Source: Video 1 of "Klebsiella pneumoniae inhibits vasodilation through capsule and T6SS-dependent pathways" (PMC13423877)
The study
The authors mount small mesenteric arteries from male Sprague Dawley rats in a pressure myograph, with or without bacteria inside the vessel, and test whether and how K. pneumoniae affects the control of vessel diameter.

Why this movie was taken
It is the non-infected control, labelled "Control". A second or third order mesenteric artery is tied onto glass cannulas, held at 37 °C and 70 mmHg, and viewed with an infrared microscope. No fluorescent marker is used; the image is greyscale transmitted light, in one panel. In the protocol, 10 µM phenylephrine (a constricting drug) is added to the bath before acetylcholine (ACh), which acts on the endothelium; whether phenylephrine is already present in the first frame is not stated. The label "100nM Ach" is on screen in the last frame but not the first. The outer diameter is the quantity measured. Frame interval, playback speed and scale are not given.

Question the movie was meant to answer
Does the outer diameter of a non-infected artery change when 100 nM ACh is present, and if so when and by how much?

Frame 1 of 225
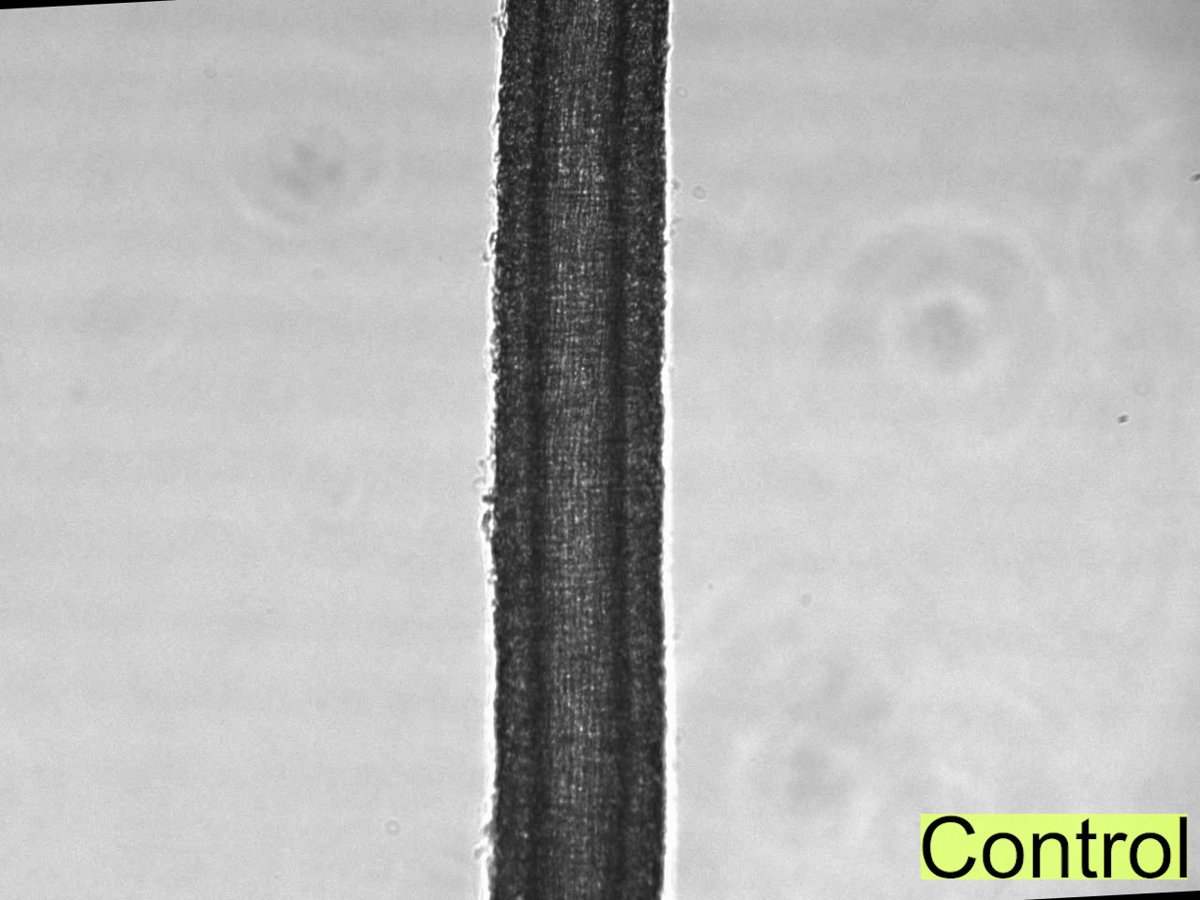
This small resistance artery sets its diameter by balancing 70 mmHg of internal pressure against the pull of smooth muscle wrapped around its wall. The thick wall flanks a narrower central lumen, and the fine crosswise texture over the lumen fits circumferential muscle cells. The lengthwise lines probably come from endothelium and folded internal elastic lamina, and the ragged outer margin is probably residual adventitia.

In such arteries, phenylephrine acts on muscle α1-adrenoceptors, raising calcium and driving myosin to contract. ACh instead acts on endothelial muscarinic receptors. The resulting endothelial calcium rise triggers nitric oxide release and hyperpolarization that spreads to the muscle, a route known to be strong in small mesenteric arteries. Adding ACh therefore tests whether the endothelium can signal and the muscle can relax; with no bacteria present, this vessel supplies the reference response.

For now the artery appears to be holding tone: its wall is very thick relative to its lumen, whereas a relaxed artery at this pressure would usually be wider and thinner-walled. Phenylephrine is probably already acting, though one frame cannot prove it, and refraction blurs the inner wall boundary. The nearly even calibre suggests uniform contraction along the segment, giving a clear starting outer diameter before the ACh label appears.

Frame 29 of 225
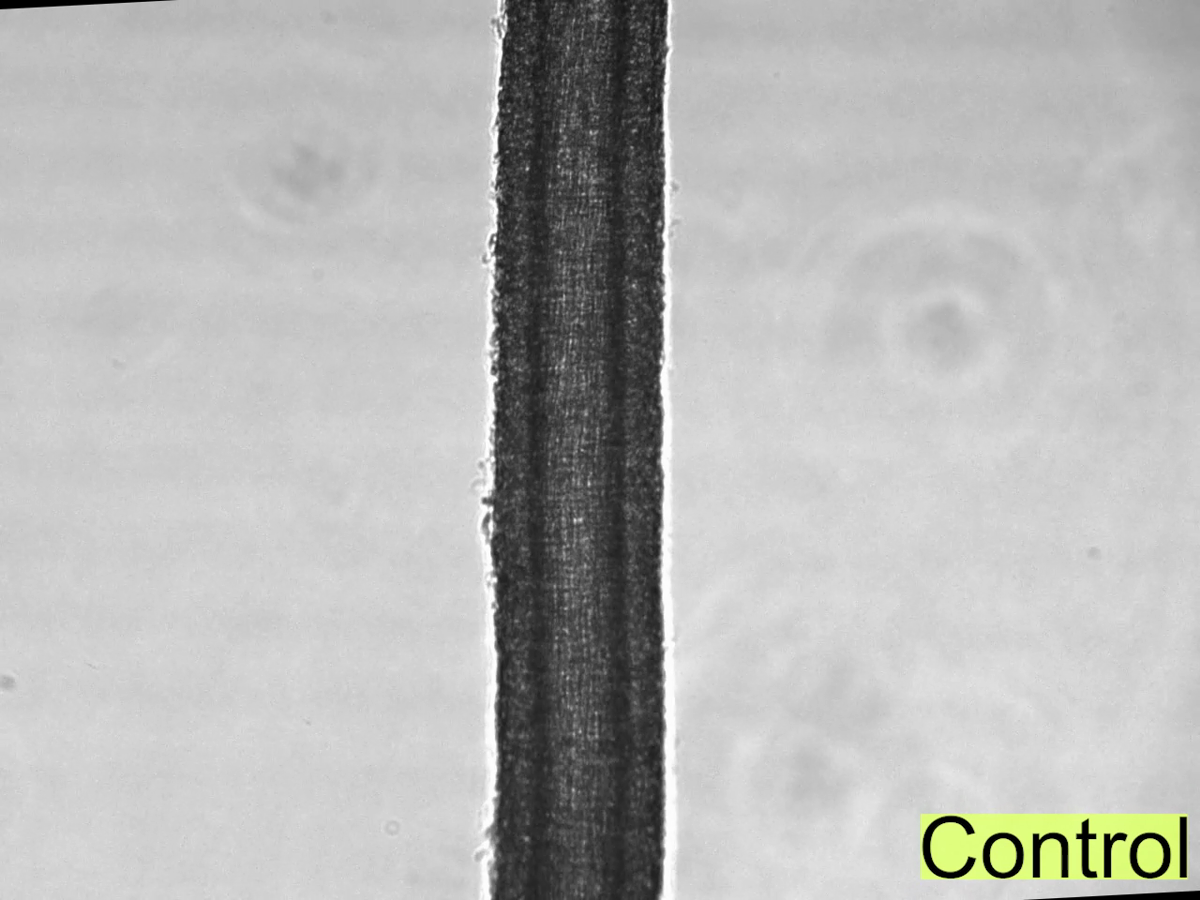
The artery is holding tone while its smooth muscle tightens and eases in a fast, regular rhythm around that set point. Outer diameter swings by about 5% from trough to crest, with crests near frames 3, 6, 10, 13, 17, 20, 24 and 27, or one cycle about every 3.5 frames. The lumen opens a little at each crest, the wall stays thick throughout, and the whole segment moves nearly in phase.

This is probably vasomotion. In rat mesenteric arteries given micromolar phenylephrine, similar swings follow membrane-potential oscillations carried by L-type calcium channels, and they are lost when nitric oxide synthesis is blocked (PMC7418934). Gap junctions would let the muscle cells share the rhythm. That would support, without proving, the view that phenylephrine is already present, and would suggest that the endothelium is already signalling. Cyclic pressure changes could also produce it, and so few frames per cycle could disguise a faster rhythm.

The ACh label has not appeared, so the starting diameter is a narrow range, about 2 to 3% either side of its mean. A true dilation would have to exceed this range and persist.

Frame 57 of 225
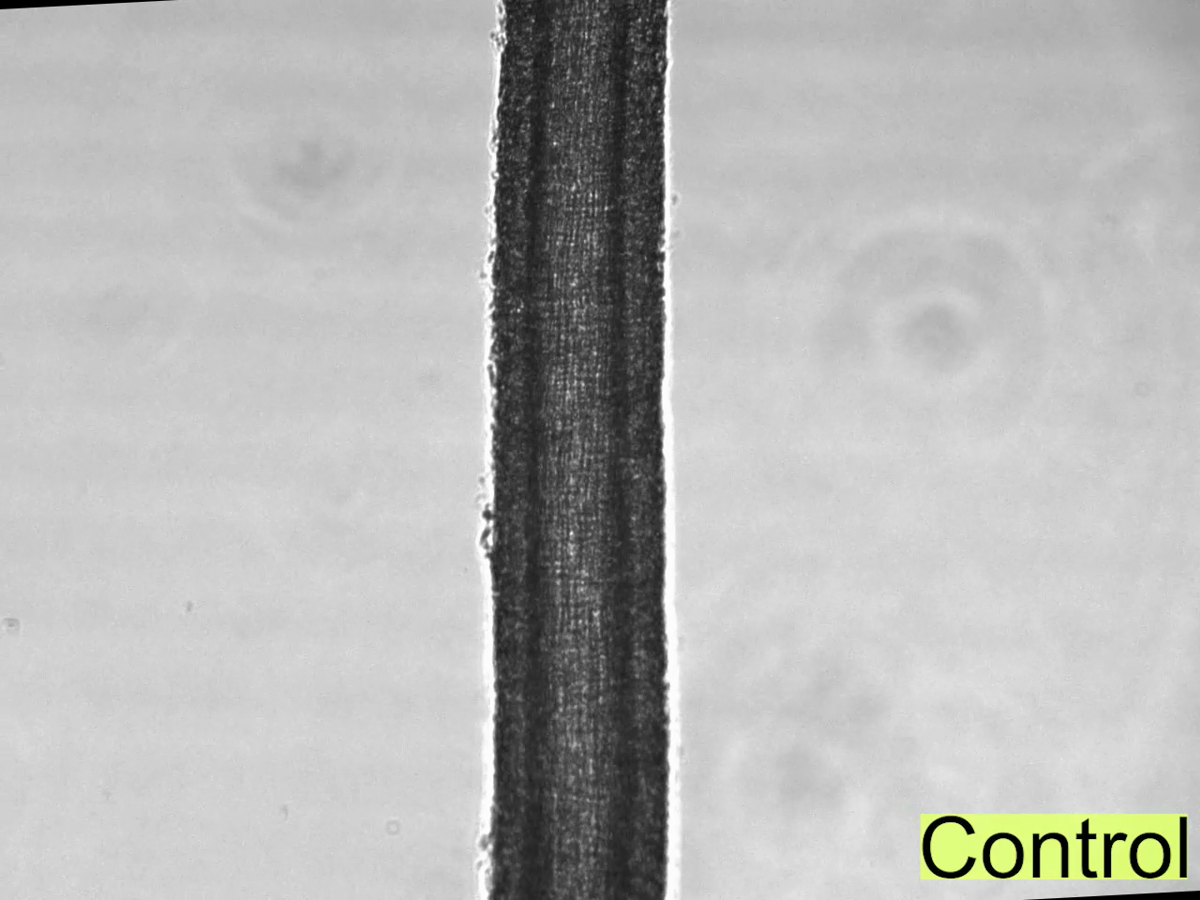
The artery keeps cycling around the same constricted set point, with no sustained dilation or added constriction. Its muscle tightens and eases about eight more times between frames 29 and 57, still once every 3.5 frames and still by about 5%. At frame 57 it is partway between crest and trough, almost exactly at its mean diameter.

Such a steady rhythm strengthens the case for vasomotion over random pressure noise, although a periodic pressure fluctuation would look similar. The muscle cells probably share a calcium and membrane-potential oscillator through gap junctions. The different parts of the segment swing almost together, as expected if that coupling is strong, and only a slight taper separates one end from the other.

The thick wall persists and the ACh label is still absent. The unchanged limits and mean of the swing provide a stable baseline for the coming test.

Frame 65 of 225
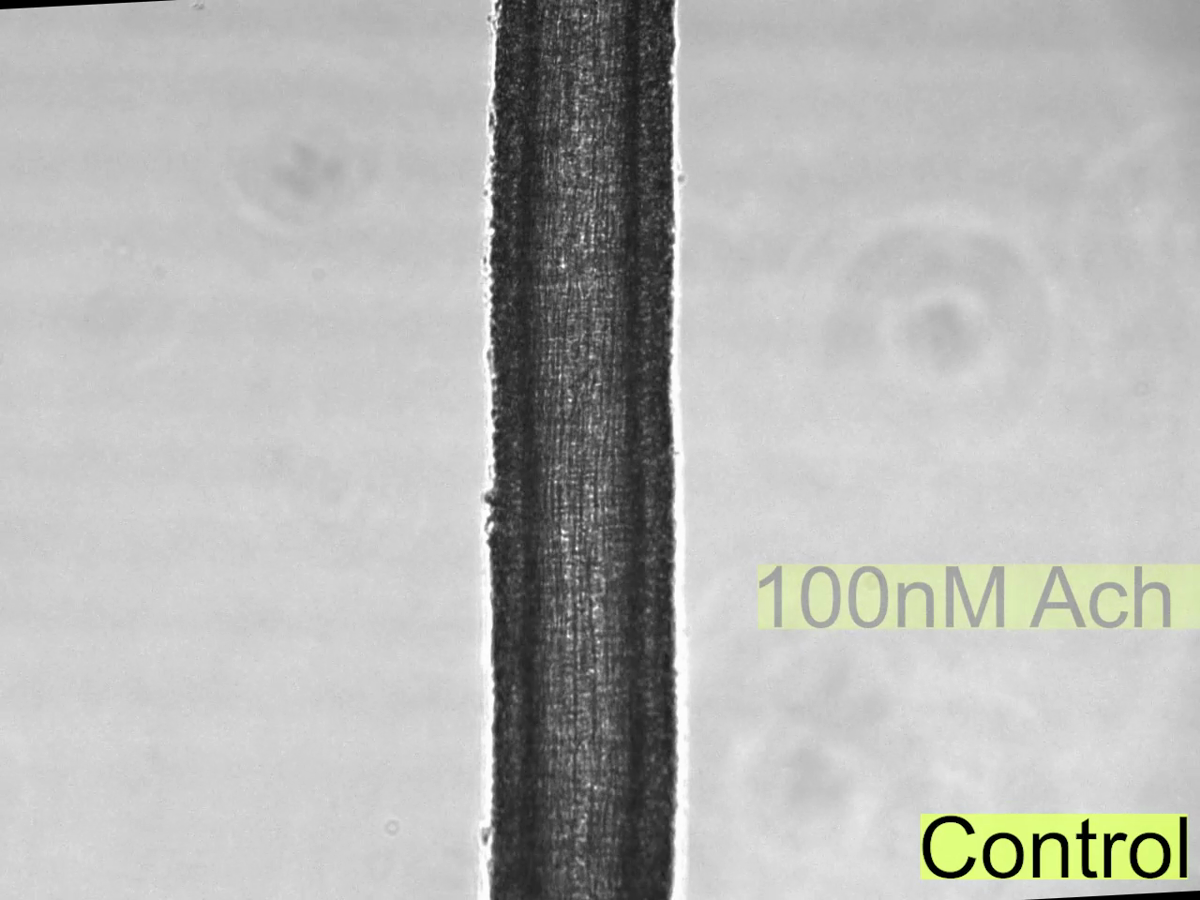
The artery has probably begun to relax to ACh, although one wide frame is not yet proof. The ACh label begins to fade in at frame 59. The muscle completes its usual swing through frames 60 and 61, then almost stops cycling: mean diameter stays within about half a percent at frames 62 to 64, something not seen earlier. By frame 65 the segment is about 6% wider than at frame 57, with a more open lumen and a slightly thinner-looking wall. Those changes fit circumferential muscle lengthening under constant pressure, probably as endothelial signals begin to lower muscle calcium.

The widening exceeds every earlier crest, the highest of which was about 3% above the mean, and it falls where the old rhythm would have brought a narrow phase. A vasomotion crest is therefore unlikely. The loss of rhythm just beforehand could mean that hyperpolarization was already silencing the muscle oscillator, though three frames are few. The label's fade-in may not mark exactly when the drug reached the endothelium.

The real test is whether the muscle stays relaxed instead of tightening again.

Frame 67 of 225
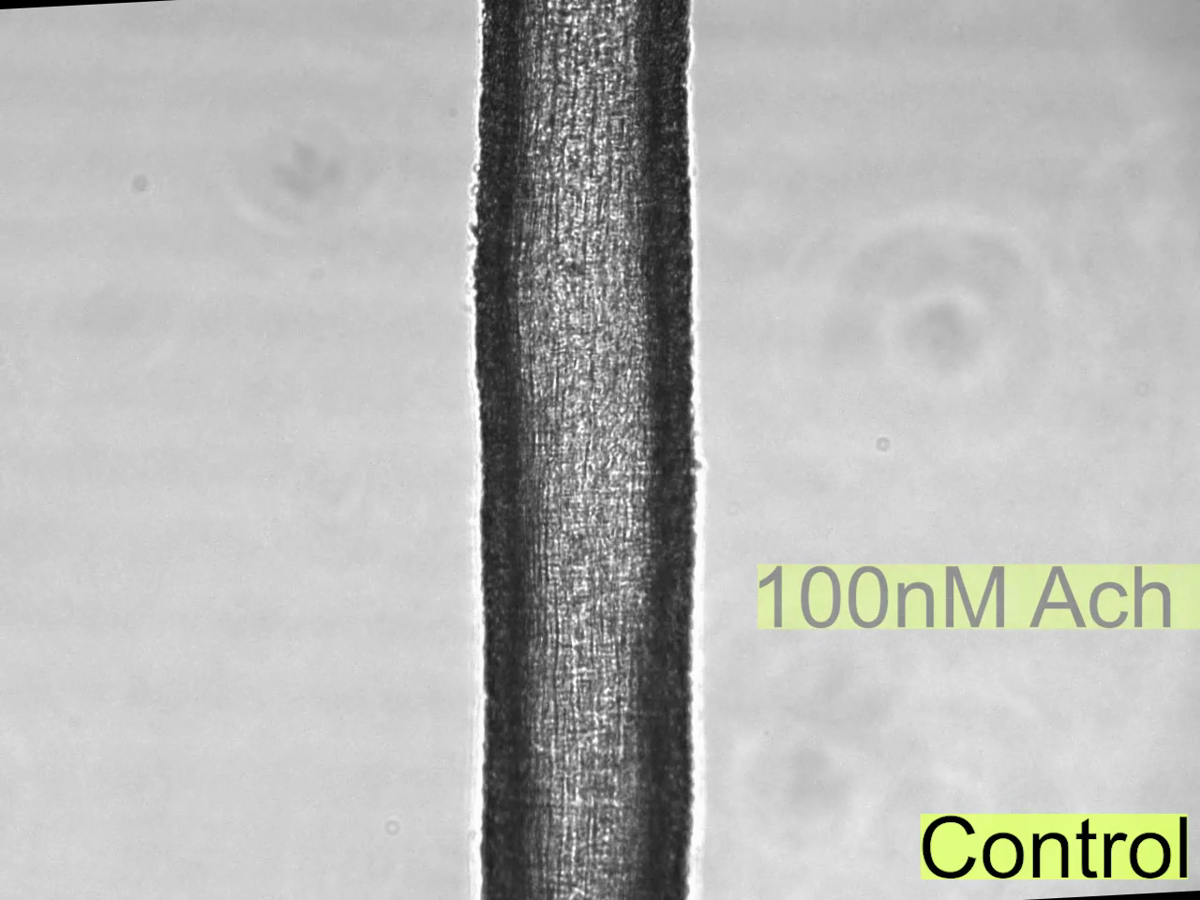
The artery is now clearly dilating, as its smooth muscle yields to the 70 mmHg inside. Outer diameter rises by about 8% from frame 65 to 66 and by about 8% more by frame 67. It is now roughly 17% wider than at frame 65 and nearly a quarter wider than at frame 57, well beyond the earlier fluctuations. Frame 65 was therefore probably the onset of relaxation, not a vasomotion crest.

The lumen accounts for most of the gain, while the wall appears thinner and transmits more light over the lumen, as expected when a fixed volume of muscle is stretched around a larger circumference. Widening also raises wall stress at constant pressure, which can speed the opening.

Both edges move outward along the whole visible segment, so the muscle cells are relaxing nearly together, though one end leads: by frame 67 it has widened by about 25% and the other by about 20%. Endothelial hyperpolarization spreading through gap junctions could coordinate this, probably with nitric oxide, but diameter alone cannot separate them. The lead could reflect earlier arrival of ACh at that end. Whether the dilation lasts is still open.

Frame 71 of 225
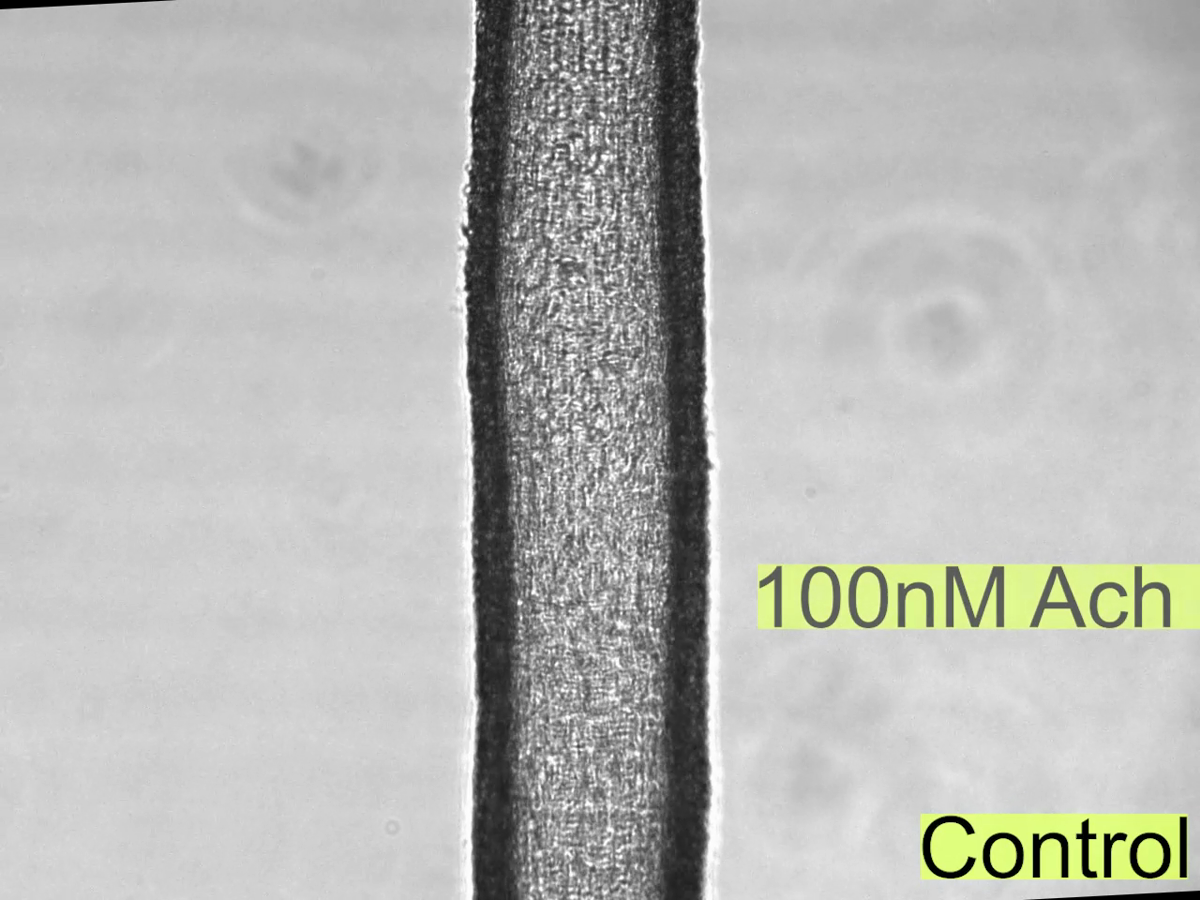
The artery keeps dilating without tightening back, so its muscle is still losing tone, though more slowly than in the first burst. Outer diameter grows by only about 2 to 3% per frame, against 7 to 9% just before. By frame 71 it is about 11% wider than at frame 67 and nearly two-fifths wider than at frame 57. No step reverses, so the relaxation is overriding any vasomotion at this sampling.

The lumen widens proportionally more, by roughly a quarter, while the wall thins, consistent with muscle cells stretching at constant volume. The coarse lengthwise lines over the lumen fade into a finer texture. This supports the earlier reading of them as partly folds in the internal elastic lamina, now flattening as the circumference grows, although a focus shift could contribute.

The slowing probably means that little active tone is left to lose and that elastin, then collagen, are taking up the load. A plateau would support this.

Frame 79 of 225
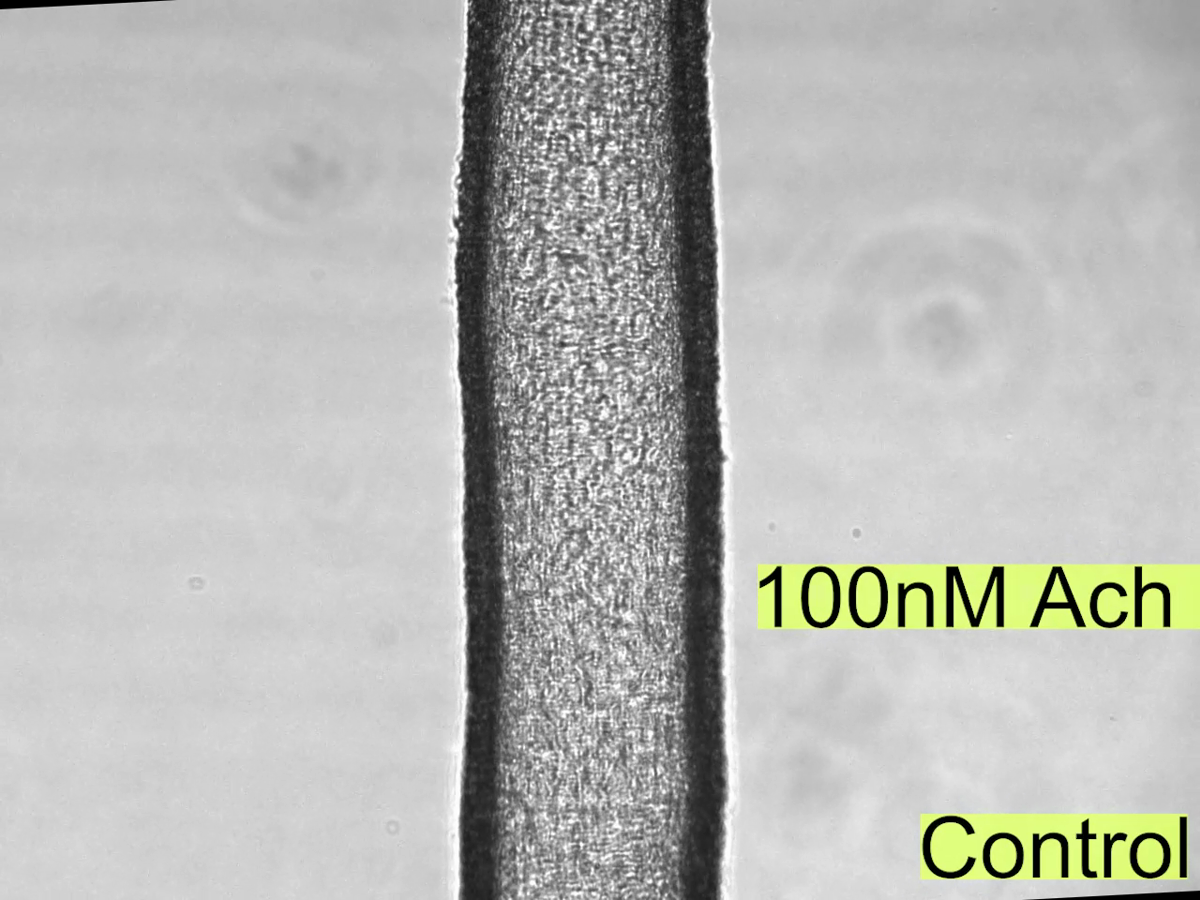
The artery is still dilating, more slowly but without a plateau, so its smooth muscle had more tone left to lose than I suggested at frame 71. Outer diameter grows by a further 10% by frame 79, or just over 1% per frame on average, with no clear tightening. The vessel is now about half again as wide as at frame 57.

The lumen gains roughly a fifth while each wall thins. The estimated wall cross-section stays nearly constant, although refraction makes the inner edge approximate. This is what stretching a fixed volume of muscle should produce, and argues against wall swelling as the cause of the widening.

The fast opening followed by a slower tail could reflect an abrupt closing of muscle calcium channels by hyperpolarization, then gradual myosin dephosphorylation and nitric oxide/cGMP signalling. Increasing load on elastin and collagen could also slow it, and diameter cannot separate these. The slight taper along the segment persists, so relaxation remains well coordinated.

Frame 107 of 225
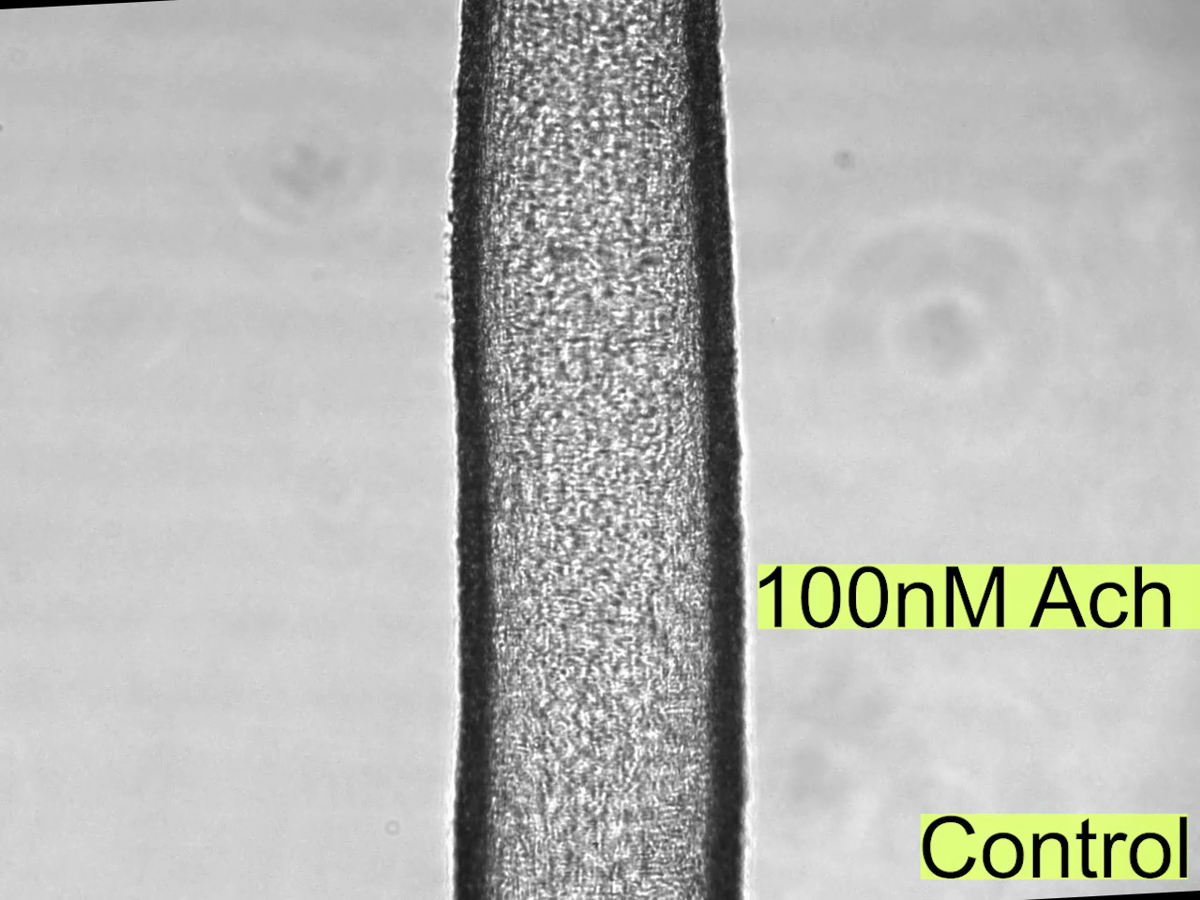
The artery has reached a plateau: its smooth muscle has given up nearly all the tone it will lose to this ACh dose, so wall tension again balances the 70 mmHg inside. Outer diameter grows by about 7% from frame 79 to 88, creeps up until about frame 97, then stays within about half a percent through frame 107. The total gain is 9 to 10%, leaving the vessel about 65% wider than at frame 57.

The muscle does not tighten again, so endothelial signalling is probably still holding its calcium low. The earlier rhythm is also gone: frame-to-frame fluctuations on the plateau are below 0.1% of diameter, against swings of about 5% before ACh. This fits muscle too relaxed or hyperpolarized to run vasomotion, though a wall stiffened by stretch would also move less.

The plateau could be the passive limit set by elastin and collagen, or a balance between ACh and residual phenylephrine tone. A calcium-free passive diameter would distinguish them. The modest taper persists in the relaxed vessel, so it is probably anatomical rather than uneven contraction.

